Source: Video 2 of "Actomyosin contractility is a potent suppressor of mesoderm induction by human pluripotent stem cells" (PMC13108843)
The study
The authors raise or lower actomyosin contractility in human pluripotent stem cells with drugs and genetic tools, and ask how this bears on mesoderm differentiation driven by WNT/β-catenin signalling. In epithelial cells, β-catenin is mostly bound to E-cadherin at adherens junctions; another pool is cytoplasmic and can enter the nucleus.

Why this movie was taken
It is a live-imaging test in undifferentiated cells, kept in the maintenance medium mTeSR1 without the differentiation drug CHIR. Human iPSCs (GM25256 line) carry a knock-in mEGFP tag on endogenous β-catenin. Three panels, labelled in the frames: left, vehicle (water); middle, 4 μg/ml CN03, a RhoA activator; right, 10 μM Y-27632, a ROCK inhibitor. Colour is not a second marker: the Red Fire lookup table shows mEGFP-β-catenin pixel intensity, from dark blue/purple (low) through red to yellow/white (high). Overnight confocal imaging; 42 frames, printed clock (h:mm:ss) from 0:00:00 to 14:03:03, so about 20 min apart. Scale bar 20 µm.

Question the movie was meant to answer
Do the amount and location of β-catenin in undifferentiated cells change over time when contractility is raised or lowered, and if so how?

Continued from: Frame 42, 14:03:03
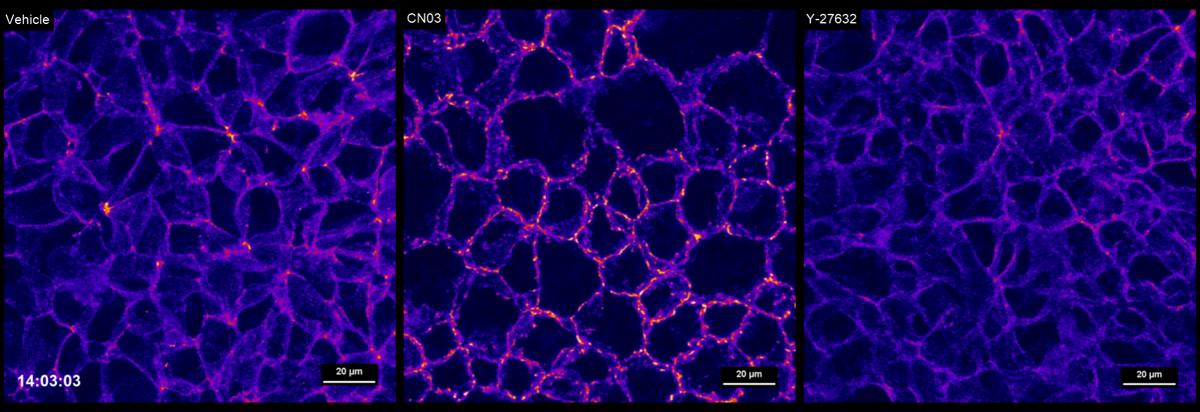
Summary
These human iPSCs form an epithelial sheet in which E-cadherin holds β-catenin at adherens junctions, and RhoA, acting through ROCK and myosin II, sets the pull on them. At 0:00:00 all three sheets carry mEGFP-β-catenin mainly at contacts, with dark interiors; the Y-27632 sheet is the dimmest.

Under CN03, β-catenin gathers into compact nodes by 1:01:40 and beads along many contacts by 2:23:55. Individual nodes form, loosen and sometimes re-form, but beading persists to 14:03:03. From about 3:25:37 the sheet becomes uneven, with small, densely beaded cells beside broad neighbours, one over 50 µm across. From about 5:00 several cells fill with diffuse β-catenin, round up and lose their place in the junctional network as neighbours' contacts close across them; some of these bodies are still visible at 14:03:03.

Vehicle cells form bright vertices and star-shaped nodes that come and go, while most junctions stay smooth. Y-27632 cells keep smooth junctions with only brief clusters. Uneven myosin pull on existing cadherin–catenin complexes probably explains the CN03 pattern, but neither tension nor myosin was imaged.

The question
Largely answered for location, only partly for amount. Raising contractility clearly changes where β-catenin sits: CN03 junctions go from outlines with scattered bright spots (0:00:00) to widespread bright beads (2:23:55, 5:29:00, 9:35:45, 14:03:03). Bright beads increase about eightfold, against less than twofold in vehicle, and typical CN03 interiors darken. Mean CN03 signal stays at or slightly below its start until about 11 hours, so the early change looks like redistribution into junctional clusters. It then ends about a tenth higher, but vehicle also recovers late, so this rise cannot be assigned to the drug.

Lowering contractility does not remove β-catenin from junctions: Y-27632 contacts end slightly brighter than they began and for much of the movie are nearly as bright as vehicle's ordinary contacts; they mainly lack bright clusters. No panel shows sustained accumulation in the nuclei of cells integrated in the sheet; the hazy CN03 cells (5:29:00, 9:35:45) are few and are leaving it. This agrees with confluent keratinocytes, where actomyosin activity restrains nuclear β-catenin and E-cadherin forms punctate complexes linked to actin cables [PMC5390311], and with kidney epithelial cells, where myosin IIB supports E-cadherin clustering [PMC6756789].

Beading is not by itself proof of high tension: in the study's companion movie with CHIR, Y-27632 contacts are also punctate from its first frame. The comparison here is relative display intensity in one field per condition, without a nuclear marker or a known drug-addition time, and focus and cell crowding also affect it.

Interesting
1. Below the centre of the CN03 sheet, one contact condenses into a node (2:03:22), opens into beads (3:25:37) and condenses again (4:06:44). This could reflect pulsed contraction, though the first node forms where a rounded cell has just divided or shrunk. Recurrence is fairly clear; the cause is uncertain. Faster imaging of myosin and E-cadherin, with FRAP and an endocytic marker, would separate pulses from turnover or internalisation.

2. CN03 cells become unequal in outlined area, with small, densely beaded groups beside broad cells (5:29:00, 9:35:45). Strong contractors may stretch weaker neighbours. Confidence is moderate, because division, field drift and sheet tilt also alter outlines. Tracked z-stacks, a myosin reporter and laser ablation of individual junctions would test this.

3. A small ring-shaped CN03 cell tightens from about 180 to 100 µm² (8:13:30 to 8:54:37), fills with diffuse β-catenin, then loses its ring by 9:15:11; neighbours' contacts later cross its remnant. At least two other regions follow a similar course, although the central cell turns hazy before it shrinks. Displacement from the junctional network is fairly clear; whether the cells are dying, and whether raised contractility is the cause, is not. Similar bright, diffuse rounded bodies appear in the companion movie's vehicle cells under CHIR. Volumetric imaging with nuclear, membrane and caspase reporters, plus a WNT/TCF reporter, would distinguish extrusion, death and nuclear β-catenin.

